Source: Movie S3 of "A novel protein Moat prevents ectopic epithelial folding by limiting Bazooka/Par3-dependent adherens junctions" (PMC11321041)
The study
The authors examine how contractile myosin and adherens junctions are patterned across the ventral epithelium of the early Drosophila embryo, using mutants of a previously uncharacterized gene, CG14427 (moat).

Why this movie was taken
It follows living tissue at the anterior end of a moat mutant embryo (label: moat-/-), for comparison with a wild-type movie. The region studied includes the ventral furrow and, anterior to it, the presumptive ectodermal anterior midgut (ectoAMG). The marker is apparently E-Cad::GFP (grey; the paper names it for the wild-type movie and the mutant movie appears to match): bright puncta are spot adherens junctions, dim lines are cell membranes. Single panel. Embryos were tilted so that the anterior quarter lay on the cover glass; the methods give confocal stacks 37 µm deep, 1 µm steps, one every 30 s. How the stacks were projected is not stated. The printed clock (hh:mm:ss) runs from 00:00:00 to 00:52:00; its zero is not tied to a stated developmental event. Scale bar 20 µm.

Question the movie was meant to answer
How do cells at the anterior ventral surface of the mutant embryo move and change shape over time?

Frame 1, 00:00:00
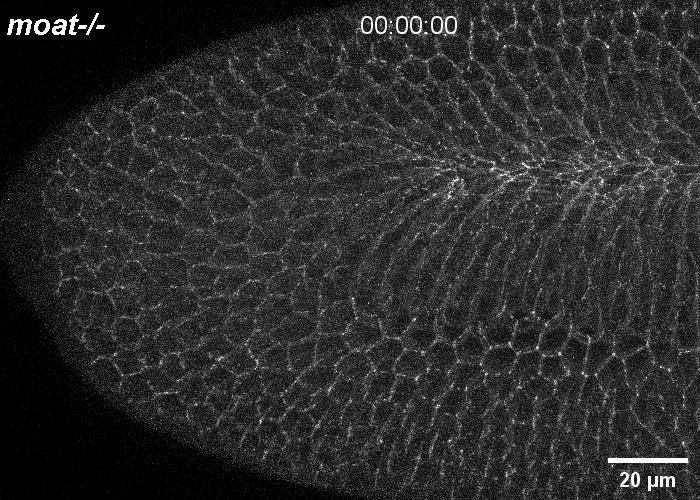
The early Drosophila embryo is a single epithelial sheet joined near its apical surface by E-cadherin adherens junctions. In wild-type embryos, Twist and Snail specify the ventral mesoderm, and Fog signalling and T48 activate Rho1 through RhoGEF2. Apical myosin then contracts and pulls on spot junctions, shrinking the cell apices so that the tissue folds inward as the ventral furrow. Anterior to the mesoderm, the presumptive ectoAMG is a separate territory with its own programme of shape change and internalization. The movie asks how cells move and deform across both regions without Moat, and so whether contraction and junctions remain correctly patterned.

Gastrulation is already under way. Along the ventral midline, E-Cad::GFP is concentrated in a crowded, irregular band, consistent with constricted apices and clustered junctions. Flanking cells are drawn out toward it, probably lateral mesoderm stretched by the pull of the constricting cells; farther out, cells remain polygonal. Mesoderm can therefore generate strong tension without Moat. At the furrow's anterior end, cells fan around its tip, while most cells nearer the pole keep broad apices with dimmer, sparser junctions. No constricted patch is evident there; the paper's wild-type movie shows none either while its furrow is forming, so this absence is not yet a defect.

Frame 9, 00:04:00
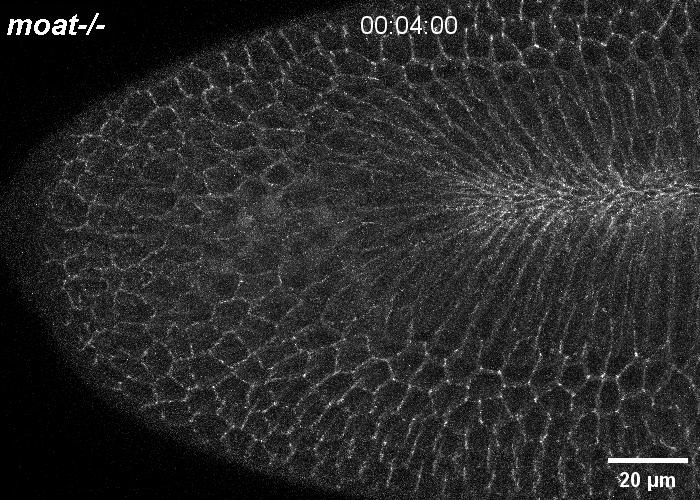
The mesoderm keeps constricting and drawing on its neighbours, so contraction is progressing without Moat. The midline's separate E-Cad::GFP clusters give way to a denser mesh of fine, closely packed membranes, and the enriched band widens from about 7 to 14 µm, as expected if more rows of apices are shrinking. In the paper's myosin recording of this same embryo, Sqh::Cherry also builds up in this band, so the constriction is active. Flanking cells become longer and straighter on both sides, more obviously on the initially shorter side, while the bordering row stays polygonal. These cells thus appear to absorb the pull by stretching. The midline and the bordering row on the initially shorter side both shift several micrometres toward the other flank, so the embryo is also rolling, which explains some of the increased symmetry.

At the furrow's anterior end, cells elongate toward the tip in a clearer fan, suggesting that tension reaches into the head. Just ahead, junction outlines fade into a hazy patch from about 1:30 onward. Those cells may be dipping, flattening or losing focused junctions; the projection cannot distinguish these. Around the patch, most apices remain broad, with no obvious local constriction.

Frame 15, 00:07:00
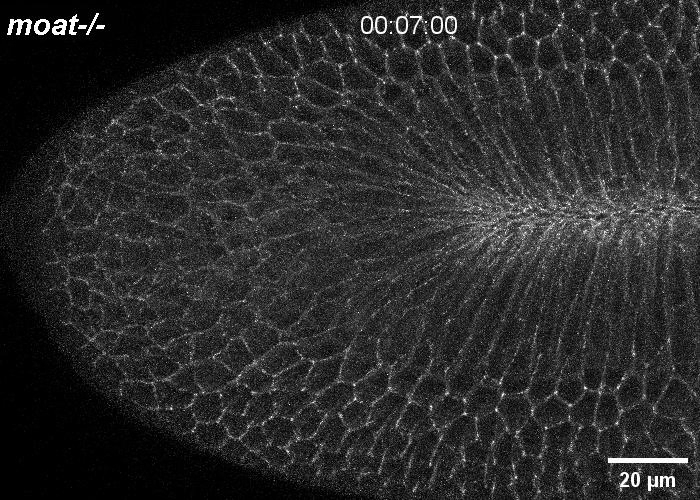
The mesoderm is still constricting rather than folding. The E-Cad::GFP mesh brightens along the midline but keeps the same width, about 13–14 µm, so the narrow, dark, broken line within it is at most a faint dip. In the myosin recording of this same embryo, apical myosin also keeps rising in this band. Flanking cells become straighter and meet the midline more squarely. Those on the initially shorter side lengthen further while the others change little. The midline and both bordering polygonal rows shift the same way by roughly 3–5 µm, so the embryo is rolling, and the two rows approach each other by only 2–3 µm. Lateral mesoderm is therefore still stretching to supply the pull, before the outer epithelium is drawn in much.

The furrow's anterior tip barely advances, but its fan of elongated cells reaches farther into the head. The hazy patch ahead regains faint outlines, many elongated toward the tip, so its earlier fading was not a lasting loss of junctions; a small change in surface height or focus is likelier. These cells look passively stretched: the presumptive ectoAMG shows no distinct constricting patch, and no apical myosin is concentrated there in the myosin recording.

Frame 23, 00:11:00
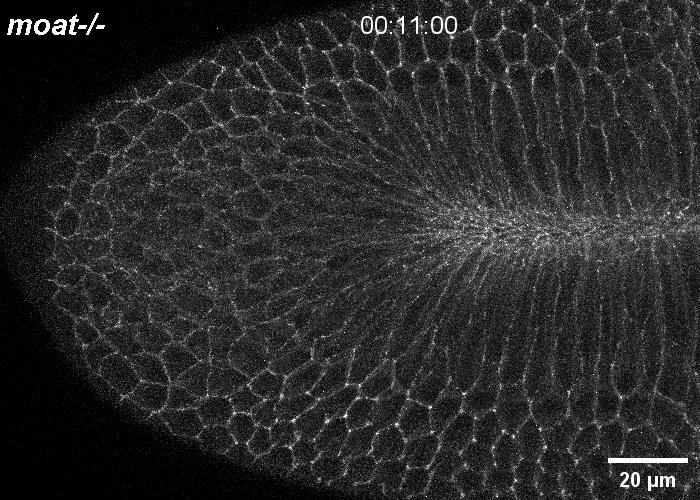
The mesoderm is nearing the end of its surface constriction, and toward the posterior of the view it begins to narrow into a fold. There the E-Cad::GFP band thins from about 13 to 10–11 µm and tapers to a line, while farther forward it remains a mesh about 13 µm wide. In other work, myosin contraction first brings the mesoderm to a transitional state from which folding continues even without further contractility [PMC8896829]; this tissue may be approaching that state. The bordering polygonal rows now approach each other by roughly 8 µm: the row on the initially shorter side moves about 7 µm toward the midline, while the opposite row hardly moves. The midline also shifts, so some rolling continues, but rolling alone would not bring the rows together. The outer epithelium is therefore starting to be drawn in.

The main advance is at the front: the dense convergence point lies roughly 10 µm nearer the pole. Some posterior flanking cells also drift forward, so this probably combines tissue displacement with newly compacted cells at the tip. Ahead of the fan, cells are elongated toward it, while those near the pole have clearer outlines and broad apices. The presumptive ectoAMG still shows no constricting focus of its own.

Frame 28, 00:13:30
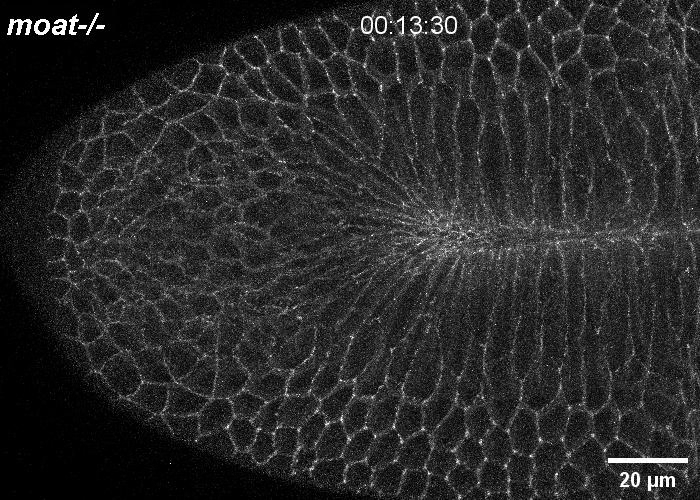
The ventral furrow now begins to fold in clearly. Over about two minutes, the broad midline mesh of E-Cad::GFP narrows to a thin line with paired bright margins, starting more posteriorly and then spreading forward; the posterior band shrinks from about 11 to 6 µm. The most constricted mesoderm apices are probably sinking below the surface, bringing the inner ends of the flanking cells together. Folding therefore proceeds without Moat, at least here. The bordering polygonal rows approach each other by another 7 µm or so, with both sides moving toward the midline, the initially shorter side faster. The fold is thus already drawing on the outer epithelium as well as on stretched lateral mesoderm.

At the anterior tip, the constricted cells stay at the surface as a compact focus that advances little, with the fan converging on it more sharply; folding lags there. Farther ahead, presumptive ectoAMG cells remain outlined, with varied but mostly broad apices, and still form no inward-folding focus of their own.

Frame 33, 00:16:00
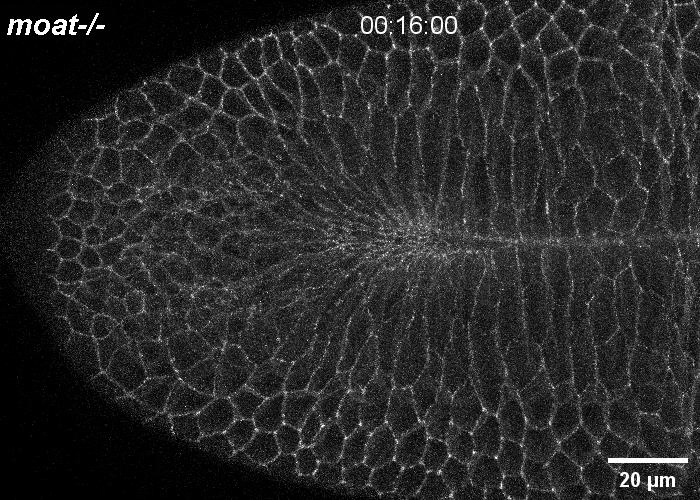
The fold is now closing over behind its anterior tip, and the tissue beside it is relaxing. Along the posterior midline, the paired E-Cad::GFP margins merge into one faint band, probably because the constricted mesoderm has sunk and its two sides have met. Flanking cells there stop being long, straight strips: transverse junctions appear within these columns, and broader, shorter polygonal apices come to border the midline, first at the posterior end. The lateral cells are probably recovering from stretch as the fold takes up tissue. The bordering polygonal rows continue to approach each other, by about 7 µm, with both sides moving toward the midline.

At the tip, cells remain constricted at the surface, but their crowded patch lengthens toward the pole by roughly 10–20 µm. Flanking tissue drifts forward by only 2–3 µm, so most of this comes from newly compacted cells. In the myosin recording of this same embryo, scattered patches of apical myosin now appear ahead of the earlier focus. Cells joining the patch are therefore probably contracting rather than only being pulled, although the edge of the presumptive ectoAMG is not marked and cells farther ahead mainly elongate toward the tip.

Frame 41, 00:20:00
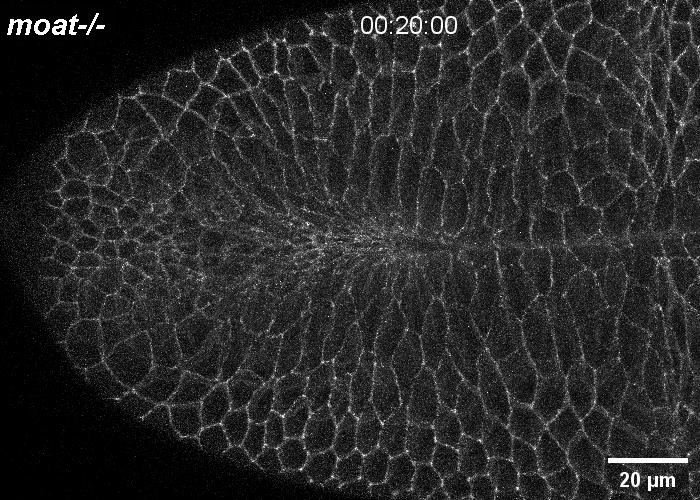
The closing fold now extends toward the pole, and stretched cells beside it recover as it passes. The crowded E-Cad::GFP focus shifts forward by roughly 10–15 µm, leaving a faint midline seam behind. Flanking columns there resolve into shorter, oval or polygonal cells with rounded ends against the seam, as expected if the constricted apices have sunk and their neighbours now meet the midline. Forward tissue drift of about 4 µm accounts for only part of this advance.

Ahead of the tip, presumptive ectoAMG cells along the midline look smaller and more crowded, while several cells on either side have notably large apices. This is regional constriction with neighbours stretched by it: in the myosin recording of this same embryo, apical myosin has spread forward through these crowded cells, so crowding by the advancing mesoderm cannot be the whole cause. They form no separate pit.

Posteriorly, a narrow transverse crease sharpens across one flank, with closely packed membranes; about a third of the way along a typical embryo, this is probably the cephalic furrow.

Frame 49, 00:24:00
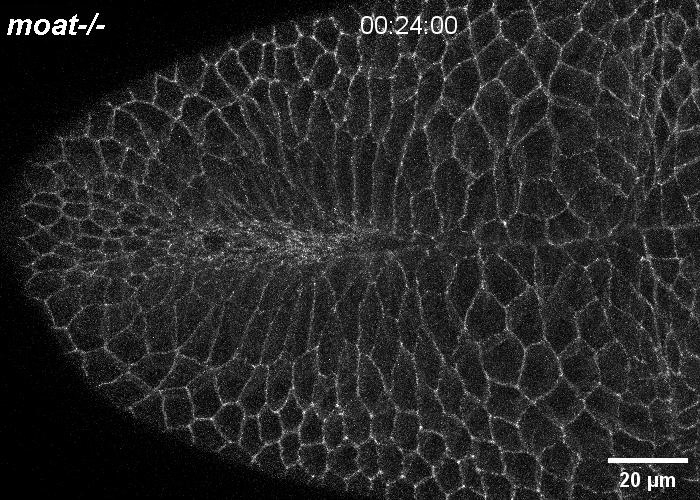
Constriction now extends toward the pole as a long midline band, while the closing fold follows behind it. The crowded E-Cad::GFP region spreads well into the territory ahead of its earlier tip. Its rear edge advances about 11–14 µm, whereas flanking tissue drifts only about 4–6 µm, so the fold is closing as well as being carried forward. By the end a faint slit, about 3 µm wide, has opened just behind the band.

Beside the band, the radial fan becomes rows of long cells meeting the midline more squarely, especially on one flank. This pattern fits tension along a line rather than at a single point. In the myosin recording of this same embryo, apical myosin fills the band along its length, so these cells are contracting. In the wild-type movies, by contrast, the furrow tip sinks at a comparable stage and the cells ahead stay broad, with no myosin band. Contraction has therefore spread into the probable ectoAMG, although the mesoderm boundary is not marked. One small open apex near the band's front could be an unconstricted cell or a tiny pit. Cells nearest the pole stay outlined, with no broad invagination.

Behind the band, more transverse junctions divide the columns, and large polygonal cells border the faint seam, consistent with continuing recovery from stretch. Early mitotic rounding could also enlarge some apices.

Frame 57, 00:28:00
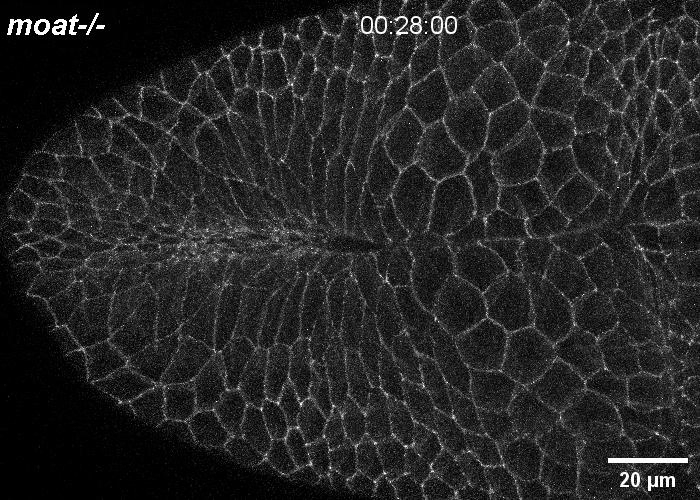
The contractile band keeps being carried toward the pole with its surroundings, and the narrow slit at its rear persists and deepens, probably as the mouth of the still-unsealed fold. The slit moves forward about 10 µm and the flanking cells just behind it 5–8 µm, so tissue displacement now contributes more than zippering. At the front, small presumptive ectoAMG cells along the midline become narrower and elongate along the head-to-tail axis. Apical myosin still fills this band in the recording of the same embryo up to 27:00, so they are compacting actively, without forming a separate pit; the small open apex noted earlier does not persist, so it was not an early pit.

Behind the slit, patches of cells on both flanks expand into broad, convex apices with continuous E-Cad::GFP borders, squeezing thin cells between them. Release from stretch alone would not easily single out such cells, so entry into mitosis, which rounds cells in known mitotic domains, becomes more likely, though no division is visible. The cells beside the band remain long and narrow, still under tension.

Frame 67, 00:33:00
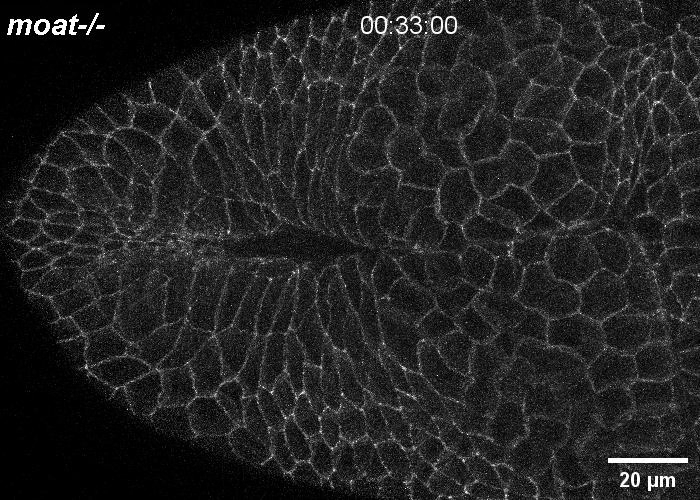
The constricted band is now folding inward along its length, so tissue near or in the presumptive ectoAMG is being internalized as a forward extension of the ventral furrow. The slit lengthens from about 12 to 30 µm and doubles in width to about 6 µm. Its front advances about 25 µm while flanking cells drift only 1–5 µm, so displacement no longer explains most of the progress. The dense E-Cad::GFP mesh gives way to a dark gap where apices have probably sunk below the projected surface. A thinner crowded line persists ahead, with outlined cells near the pole and no separate pit. Without Moat, tissue this far forward can thus fold with the furrow, although the mesoderm–ectoAMG boundary is unmarked. Cells beside the slit remain elongated, still feeding or resisting the fold.

Behind it, the broad rounded cells begin dividing, which strongly supports the suspected mitosis. On one flank their outlines break into smaller, fainter profiles by about 31:30; on the other, pinched paired outlines appear by the end, consistent with cytokinesis.

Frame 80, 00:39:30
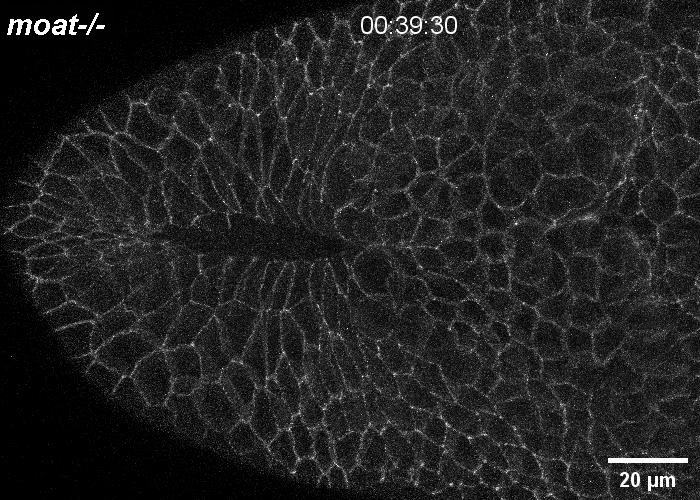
Internalization keeps spreading toward the pole, but more slowly than before. The fold's mouth lengthens from about 30 to 47 µm: its front advances about 17 µm while its rear moves very little, so the opening is extending rather than drifting. It broadens from about 6 to 9–10 µm by 36:30 and then stops widening. Ahead of it, the dense E-Cad::GFP mesh is steadily used up, leaving a short knot, as expected if the constricted cells are passing over the lip. Cells near the pole now stretch and converge on that knot, so tension has reached the far anterior. Presumptive ectoAMG cells are probably entering this shared opening, still without a separate pit. Beside it, one flank's first row of cells shows shorter visible apices, perhaps because their inner ends are bending inward.

Behind the mouth, many broad cells are replaced by clusters of smaller profiles, consistent with completed divisions. Other large, rounded cells appear, including one at the rear lip, so mitosis is probably asynchronous.

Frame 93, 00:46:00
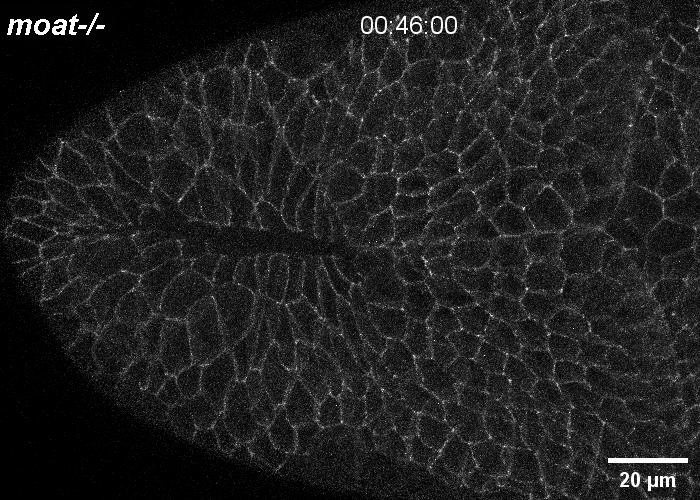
The fold's mouth has almost stopped spreading and begun to close. It is about 50 µm long, with its front only about 5 µm farther forward and its rear barely shifted, but it narrows from roughly 9 to 5 µm, mostly after about 43:00. The lips are therefore approaching each other while the front stalls short of the pole, where cells still converge on the midline. The forward push into the presumptive ectoAMG has probably spent most of its contracting cells, though slower deep internalization would be hidden here.

Along one lip, cells show shorter, broader apices, and farther forward on that flank several formerly narrow cells become strikingly large. Relief from tension could explain this, but early mitotic rounding is also likely; no division is visible there yet. Near the rear of the mouth, neighbouring cells remain long and slender, so strain persists locally.

Behind it, more large, rounded cells give way to groups of smaller profiles, consistent with continued division. Cells from both flanks now abut along a straighter, more continuous midline seam, as expected of a settled closure.

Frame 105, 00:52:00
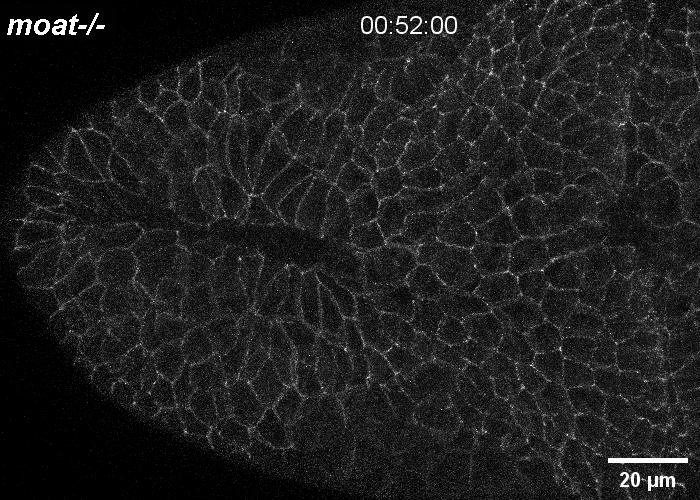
The fold's mouth closes partly, then gapes again. Its lips continue together to about 4 µm apart at 48:00, but the rear part widens back to roughly 7 µm by 51:30 while the front part pinches down to a thin line. The wide opening thus shortens from about 50 to 35–40 µm, mainly by losing its front, and its rear end shifts little. Lips meeting at the front fit sealing from the pole end; the renewed gape behind could come from reshaping of the flanking cells or from residual tension, which this movie does not separate. Beside the pinched part, E-Cad::GFP outlines fade as the area darkens, possibly because presumptive ectoAMG cells are sloping inward, although a focus change could look similar. Without Moat, this tissue has folded as a shared slit, and no separate pit has appeared.

On one flank, the strikingly large cells give way to many smaller profiles, supporting mitosis over simple relief from tension. Along the opposite lip, narrow cells become broader and oval, while slender cells persist near the rear of the mouth on the first flank, so relaxation is uneven. Behind the mouth, a rounded cell beside the seam becomes elongated near the end, probably dividing. The seam becomes less straight as neighbours reshape, and a dark depression grows where the probable cephalic furrow approaches the midline.

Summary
In the early embryo, apical myosin pulls on E-cadherin junctions, shrinking cell apices and folding the sheet; softer neighbours stretch to supply tissue. Without Moat, mesoderm cells were already constricted at 00:00, and flanking cells lengthened toward them until about 07:00. Midline apices stayed crowded at the surface through about 11:00 while the outer rows began to converge, then sank clearly by 13:30, beginning posteriorly. Flanking cells behind the closing fold shortened into polygons by 16:00–20:00, consistent with release from stretch. The crowded region spread toward the pole, becoming a long midline band by 24:00, mostly through newly compacted cells and partly through tissue drift. A faint slit behind this band was visible by 24:00, and from 28:00 to 33:00 it lengthened much faster than its flanks drifted, so anterior tissue was probably folding inward. The mouth reached about 50 µm, narrowed to about 4 µm by 48:00, then pinched shut at its front while its rear gaped to about 7 µm. Meanwhile, rounded cells behind it gave way to smaller profiles from about 31:30, consistent with mitosis.

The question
Anterior ventral cells first keep broad apices and stretch toward the mesodermal focus (00:00–11:00). Midline cells then crowd and narrow while their neighbours enlarge or elongate (16:00–24:00), and the surface opens as a slit extending toward the pole (24:00–46:00). Thus the probable ectoAMG deforms in continuity with the ventral furrow, without a separate pit. Two other movies of the paper help. In a myosin recording of this same embryo, which ends at 27:00, apical myosin spreads forward with the crowded band, so these cells contract actively. In wild-type movies, the furrow tip sinks in place, no myosin band forms ahead of it, and the cells there stay broad and later round up; crowding and internalization begin only about half an hour or more after the furrow closes. Moat therefore appears to keep contraction and junctions out of the ectoAMG while the mesoderm folds. Less clear are where the mesoderm boundary lies, how deep the cells go, and how much embryos vary.

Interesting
The fold mouth does not seal smoothly. Its lips come within about 4 µm and then part again behind a pinched front, while the seam farther back has closed. Contraction may be exhausted, or internalization may continue out of sight. I am sure of the changing width, not its cause; cross-sections, longer imaging and laser cuts at the lips would help.

Mitotic rounding neighbours the fold. Broad cells and their smaller successors appear behind the mouth (33:00) and later beside it (46:00–52:00). Wild-type ectoAMG cells round up while still at the surface, whereas here the midline cells constrict first. Division could relax lateral tension or hinder closure. Mitosis is likely, a mechanical role speculative; a histone marker and *string* (cdc25) mutants, which block these divisions, would test both.

Apices stay tightly constricted for several minutes before sinking (about 07:00–13:30), and folding spreads from posterior to anterior. In other work the mesoderm passes a transitional state, after which folding continues without myosin contractility [PMC8896829]. Whether the forward extension has the same two phases is unknown, since projection can hide shallow bending; imaging myosin and membranes in depth, with local optogenetic inhibition of Rho1, would test this.

